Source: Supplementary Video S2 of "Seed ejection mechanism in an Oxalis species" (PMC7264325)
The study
The authors use high-speed filming, microscopy and mechanical analysis to study how an Oxalis species (probably Oxalis corniculata, not definitively identified) ejects its seeds. Ripe fruits came from plants growing naturally in a park in Qingdao, China. Each seed is dark red and wrapped in a translucent aril, an outgrowth covering the seed, with a smooth outer and a rough inner surface. The seed has a protrusion at one end and a hilum at the other.

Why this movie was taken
It belongs to the part on how a seed is triggered. One seed in its aril, apparently out of the fruit on a pale surface, is touched with a syringe needle (the dark rod from the top). Single greyscale view, no stain or fluorescent marker. The matching figure sequence was recorded with a Phantom V2512 camera, listed at 70,000 frames per second; the movie's playback speed is not stated. No clock or scale bar is visible in the frames supplied; the smallest aril dimension is given elsewhere as 1.21 mm.

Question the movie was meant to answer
How do the aril and seed respond to needle contact, does the place touched matter, and where does any change begin?

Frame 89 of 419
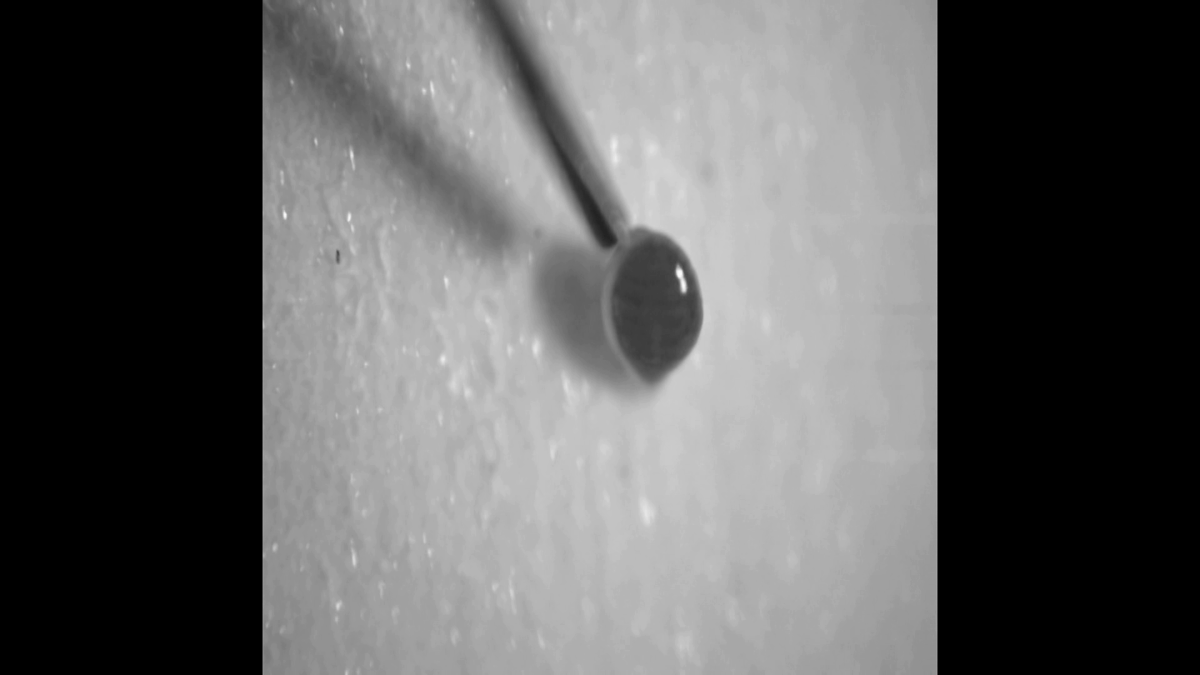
The system is a small catapult: one ripe Oxalis seed sealed inside its aril, a living, water-filled coat. In Oxalis generally, turgid aril cells are thought to strain the coat, so that it stores elastic energy while it stays closed. When the coat splits, its layers can relax, and it curls back or turns inside out within a fraction of a millisecond to a few milliseconds, pushing the seed away. No nerve or muscle is needed, and the release is too fast for growth or for water moving slowly between cells. Touch probably acts mechanically, by adding enough local stress to start a tear, rather than through a signalling response. The experiment asks whether a needle can start that failure, whether the place touched matters, and where the split begins.

For now the aril is still essentially closed and probably loaded. The dark seed shows through it, a continuous pale rim of aril tissue lines one flank, and the outline tapers smoothly to a point at the end away from the needle, with no open gap on the visible side. The one irregularity is a small, translucent bulge at the blunter end, right beside the needle tip. The needle is already in place and still, so the bulge could be tissue displaced by contact, the first sign of failure, or simply local anatomy. No dent is obvious, so firm contact stays uncertain. Which end bears the hilum or the protrusion cannot be told from this view.

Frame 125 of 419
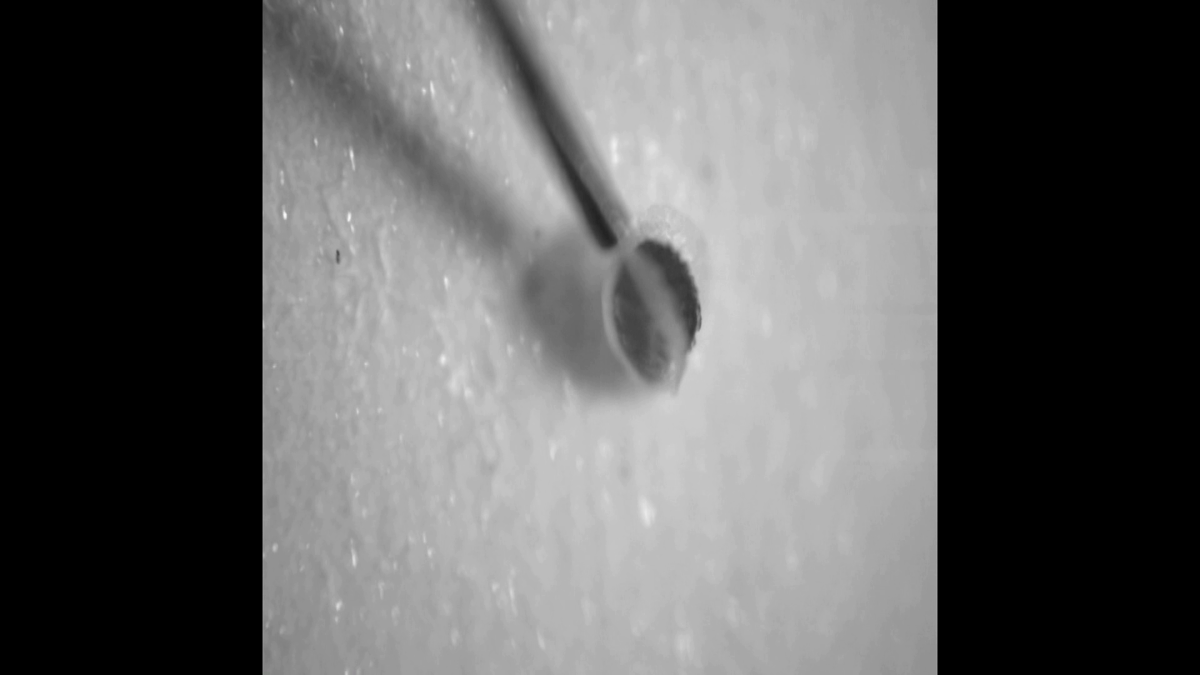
The aril has failed and is releasing its stored strain, and the opening starts beside the needle. The small bulge already present there is the first thing to grow, spreading along the rim of the blunt end. A rough, translucent fringe then flares out, and the opening runs along the flank facing away from the needle, reaching the tapered end within about 0.17 milliseconds of the first bare strip of seed appearing. The needle does not visibly move meanwhile, so the coat's own tension, rather than continued pushing, probably drives the spread.

The pale band sweeping across the seed is probably the thick edge of the retracting aril. Beyond it the bare seed coat shows a toothed profile, the ridges that the smooth coat had hidden. The fringe's texture fits the rough inner surface turning outward, as expected if the inner tissue expands while the outer layer shortens. A loose flap now juts from the tapered end.

The seed remains partly wrapped on the needle side and has not left. Every sixth movie frame only repeats the one before, so if each distinct frame is one camera frame, this interval took about 0.43 milliseconds, with visible growth only in the last third of a millisecond.

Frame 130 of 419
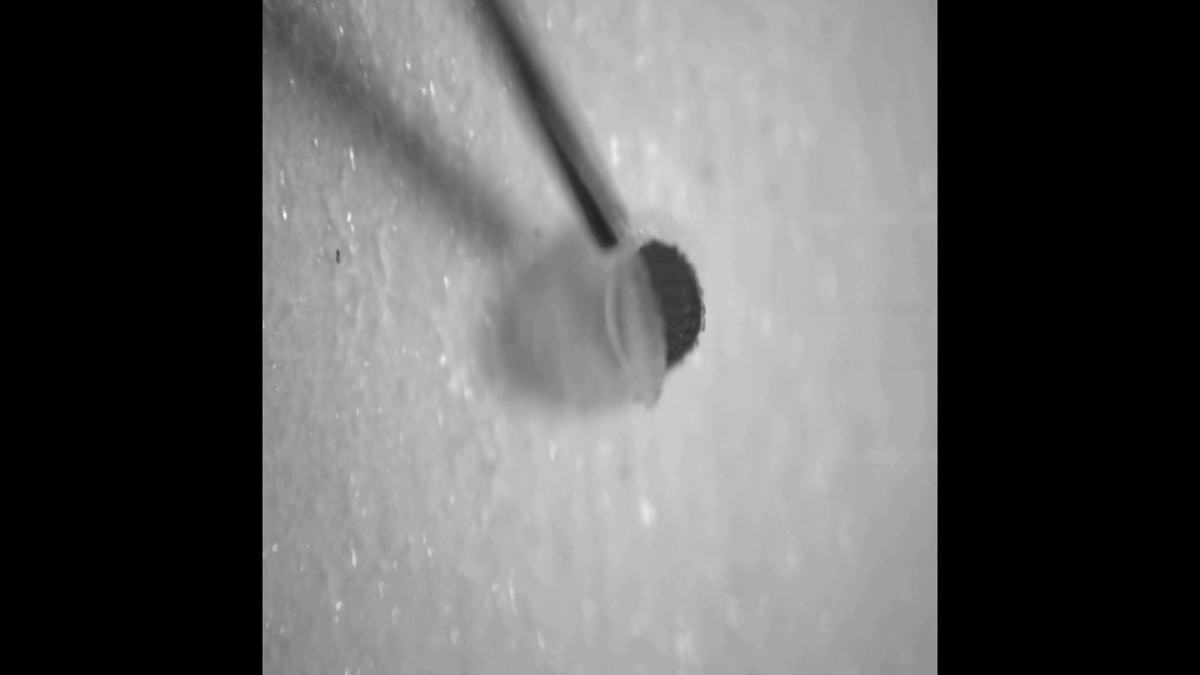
The aril is peeling back around a seed that has hardly moved, so most of the visible motion is still the coat turning rather than the seed flying. Its retracting edge sweeps steadily across toward the needle side, roughly doubling the width of bare, ridged seed coat. The strip where the seed showed through intact aril narrows and is lost behind paler tissue. There the everting coat has probably folded back on itself, and the double layer scatters more light.

At the tapered end, the flap swings toward the needle side and becomes blunter, while the fringe at the blunt end fades, perhaps tilting out of view. The broader, paler shadow fits a translucent sheet spreading, although lifting off the surface could contribute.

With the needle still, stored strain probably drives this sweep. The seed's exposed edge shifts only slightly, as expected if its inertia holds it while the lighter coat moves. If each distinct frame is one camera frame, this took about 60 microseconds.

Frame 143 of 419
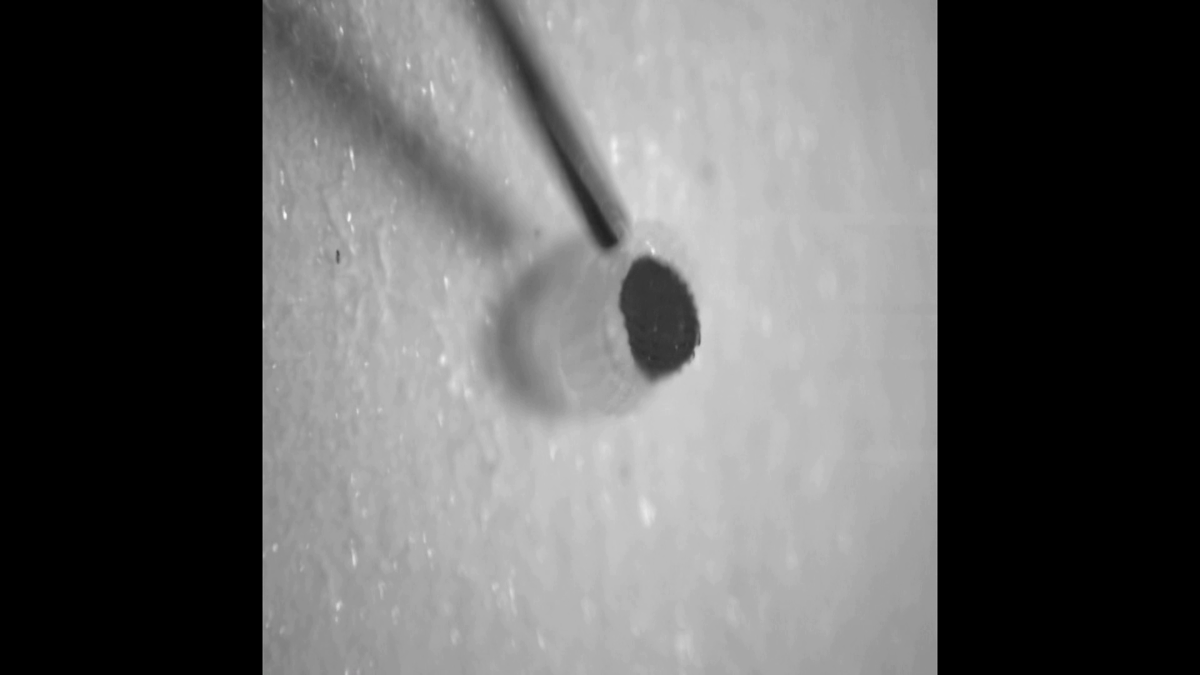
The aril has moved from uncovering the seed to unseating it. Its retracting edge crosses almost the whole seed, leaving a nearly complete oval of bare, ridged seed coat. The aril now spreads toward the needle side as a broad translucent sheet with a scalloped edge and faint cross-ridges. That relief is probably its rough inner surface, perhaps moulded against the seed's ridges, so eversion looks well advanced. Pale tissue persists around the blunt end, so the fringe I described as fading had not gone.

The seed itself starts to move late in the interval. Its blunt end slips away from the stationary needle by roughly an eighth of the seed's length, and its outer edge hardly shifts. The everting aril is probably now pressing against the seed, passing recoil energy to the heavier body. A small tilt or movement toward the camera could also contribute. If each distinct frame is one camera frame, this took about 160 microseconds.

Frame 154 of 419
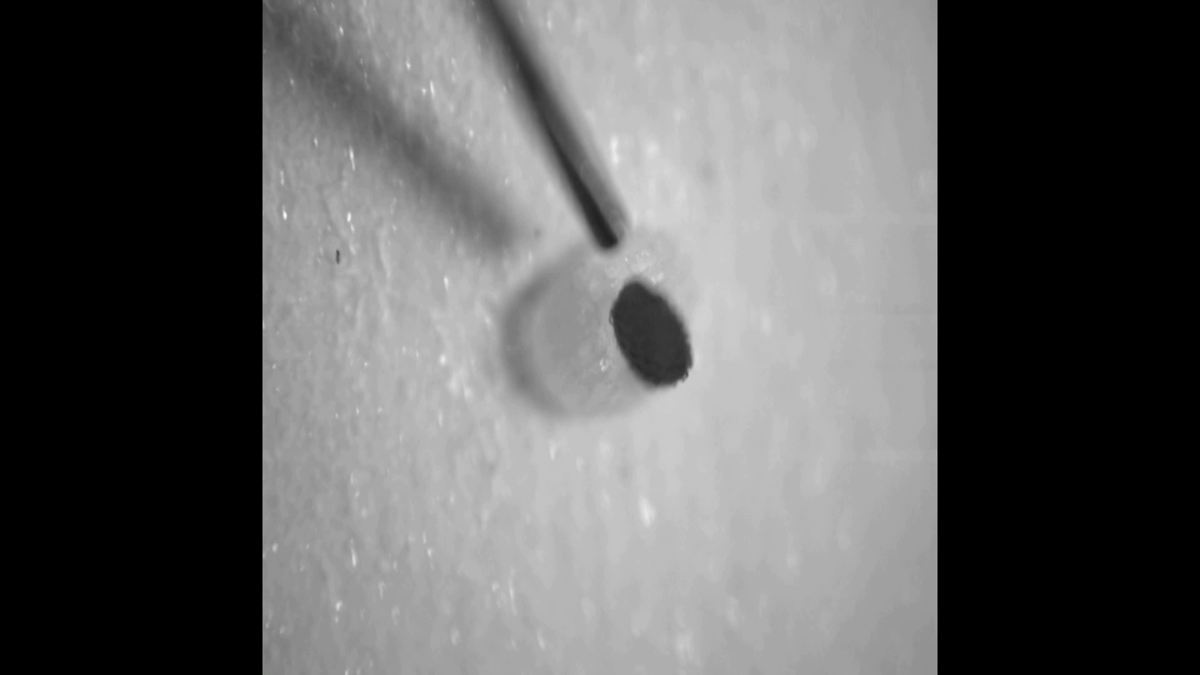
The aril's recoil is now turning the seed as well as shifting it. The blunt end draws away from the still needle by about a fifth of the seed's length, while the tapered end moves much less, so the long axis swings round. The aril probably pushes off-centre, putting some of its elastic energy into rotation rather than straight flight.

The seed's outline also becomes shorter and narrower, and a small ledge appears on its needle-side edge. A tilting or rolling seed would explain both, though aril tissue could hide part of it. This shrinkage weakens my suggestion of movement toward the camera.

The aril is no longer spreading: its shadowed outer margin draws inward, and its cross-ridges give way to bright, crinkled patches beside the seed and near the needle. The wet inner tissue is probably buckling as tension relaxes, although settling toward the surface could also narrow the shadow. The seed still adjoins the aril, so ejection is incomplete after roughly another 130 microseconds, if each distinct frame is one camera frame.

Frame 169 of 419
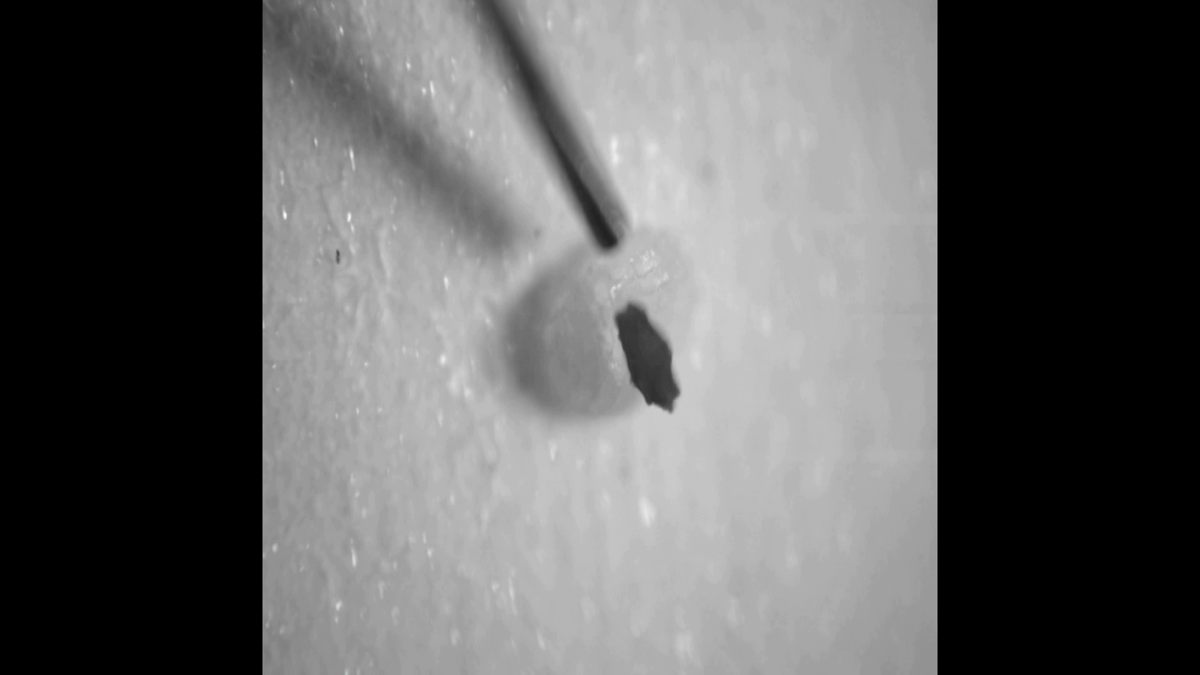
The seed is now rolling about its long axis as it leaves the aril, so the recoil has given it spin as well as forward motion. Its outline narrows steadily by about a third while its length hardly changes, as expected if a flattened seed turns toward edge-on; this supports rolling over simple covering by aril. The transverse ridges of the seed coat now stand out in profile as coarse teeth.

Both ends draw away from the still needle by nearly a quarter of the seed's length, so it now translates fairly evenly, probably on momentum already gained. The spent aril stays behind: its wet, crinkled tissue lies near the needle, fills the space the blunt end has left and still borders the seed's needle-side edge.

The broad grey area beside the seed is a mixture. A rounded, rough-textured lobe of everted aril lies within it, while the darker border and overall darkening are probably shadow from the aril and seed, since the needle's shadow falls to the same side. This took roughly 170 microseconds if each distinct frame is one camera frame.

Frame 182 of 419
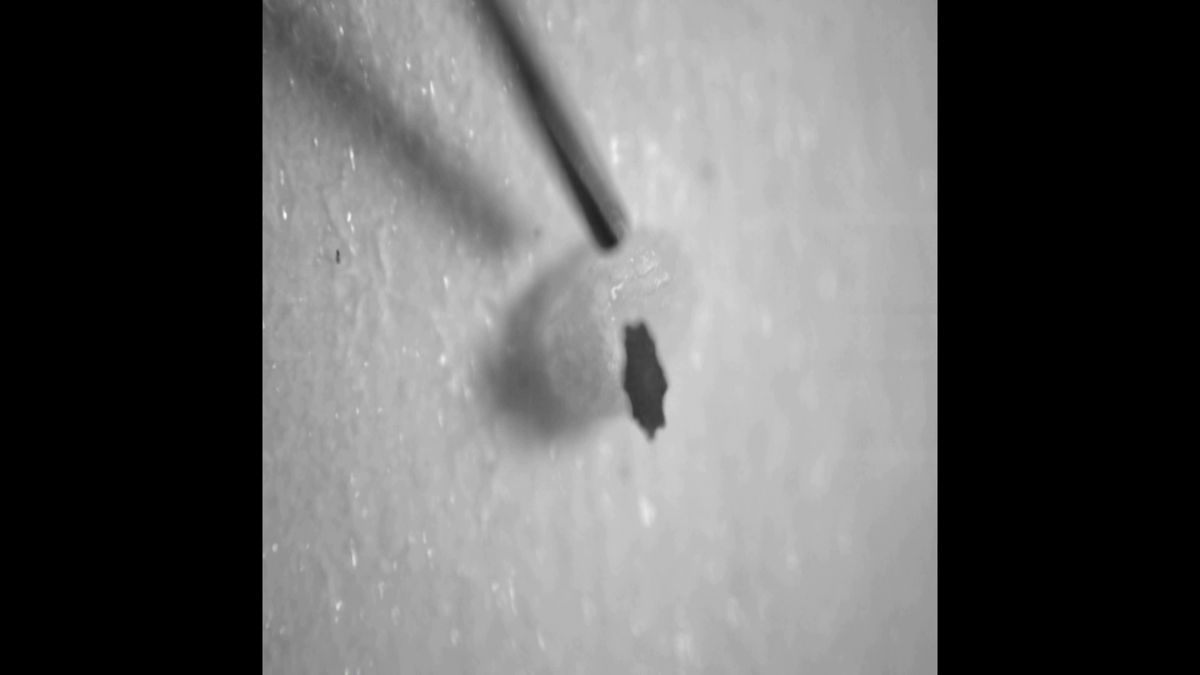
The seed is now probably airborne, lifting off the surface as well as sliding past its spent aril. The clue is its shadow: a dark, blurred patch draws out on the needle side and separates from the paler rounded area beside the seed, as expected when a body rises away from what it shades. This revives upward motion, which I had played down when the outline shrank.

The seed also keeps its spin. Its tapered end swings toward the needle side, turning the long axis by roughly ten degrees, while the outline narrows only a little more and ridge teeth now show along both flanks, consistent with continued rolling. Its centre moves about another fifth of a seed length from the needle, at a fairly even pace.

The crinkled aril tissue hardly moves and a gap opens between it and the blunt end, so most of the stored strain has probably been spent and momentum now carries the seed. Overlap in this view still hides whether the last contact has broken.

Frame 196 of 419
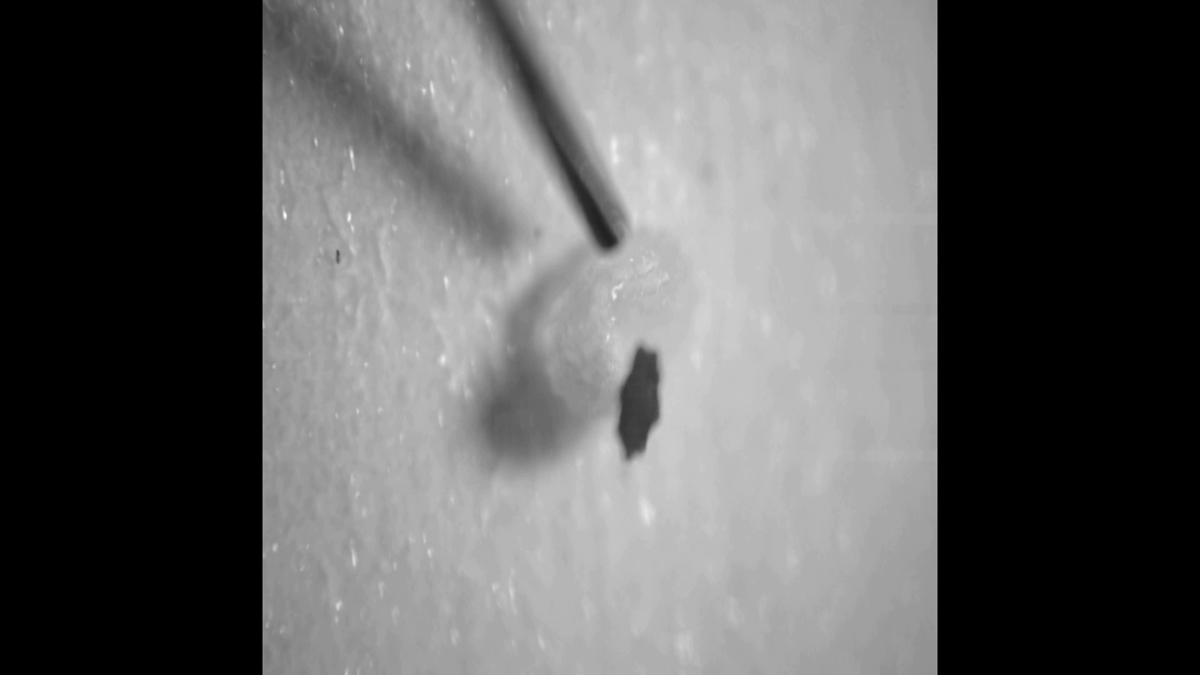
The seed is now coasting, carrying the linear and angular momentum the aril gave it. Its centre moves another fifth of a seed length from the needle at much the same pace, while its long axis swings steadily through about 17 degrees, the tapered end still leading toward the needle side. The outline keeps nearly the same width and length, so the long-axis roll has slowed or the flattened seed is near edge-on, where further roll alters its profile little.

The pale gap between blunt end and crinkled aril widens with no visible strand bridging it, and the spent tissue barely moves, as expected if contact has ended. The shadow slides farther out from beside the aril, consistent with flight above the surface.

As the shadow clears, the rounded, rough-textured lobe of everted aril shows more of its edge. If each distinct frame is one camera frame, this took about 170 microseconds.

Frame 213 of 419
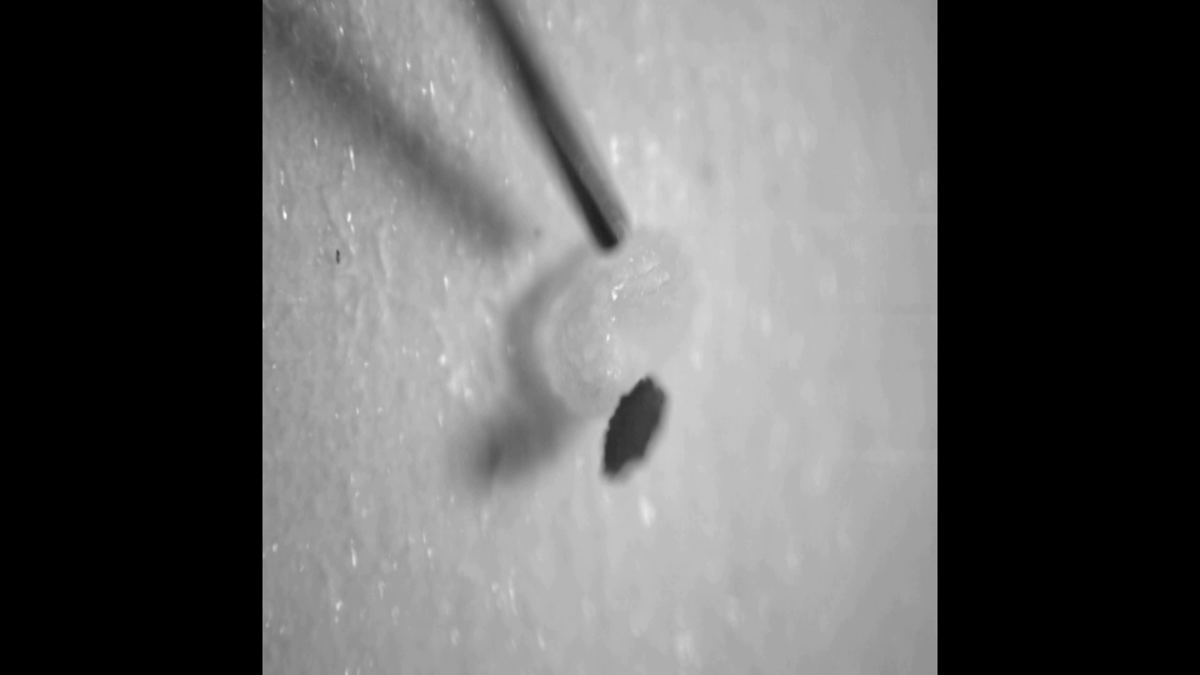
The seed is still in free flight and still rolling, so the spin from the aril has outlasted contact. Its outline broadens again by about a fifth while its shadow shrinks from a rounded patch to a narrow band. Camera and light see it from different directions, so opposite changes fit a flattened body turning about its long axis. My suggestion that the roll had slowed now looks wrong: the seed was probably passing edge-on.

The long axis also swings another 15 degrees or so, and the seed's centre travels nearly a quarter of a seed length. Its shadow moves farther and separates slightly more from it, so the seed is probably still rising; its softening edges would fit it leaving the focal plane.

The spent aril stays put as a rounded, rough lobe with its own crescent shadow, probably its relaxed, everted shape. If each distinct frame is one camera frame, this took about 200 microseconds.

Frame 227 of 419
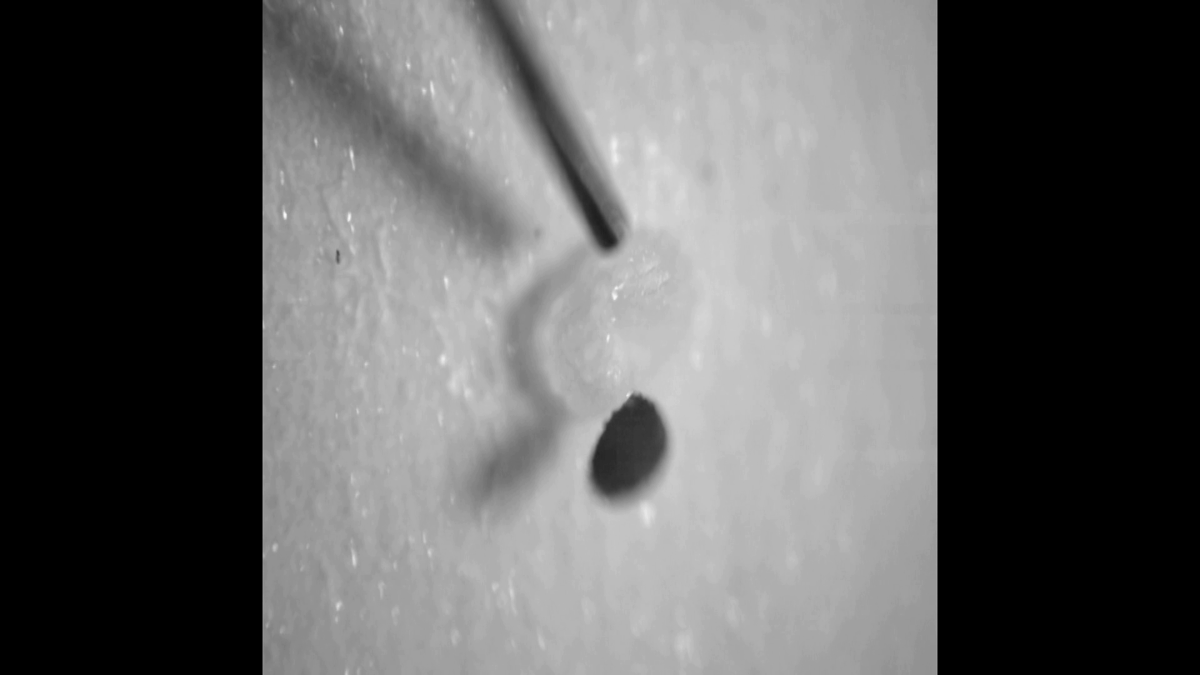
The seed is still rolling about its long axis, turning one of its broad faces toward the camera. Its outline widens steadily by about half while its length barely changes, and its shadow thins to a narrow band, as expected for a flattened body seen from two directions. The ridge teeth now stand out mainly along the aril-side edge, while the far end looks smooth, through rotation or slight defocus. From nearly edge-on around frame 196, this approaches a quarter turn in a little under 0.4 milliseconds, if each distinct frame is one camera frame, or several hundred turns per second.

The seed's centre moves about another fifth of its length from the needle, so it loses little speed. The swing of its long axis, however, almost stops in this view. The gap between seed and shadow hardly grows, so my inference of continued rise is not supported here. The spent aril stays unchanged, so its elastic work is probably finished.

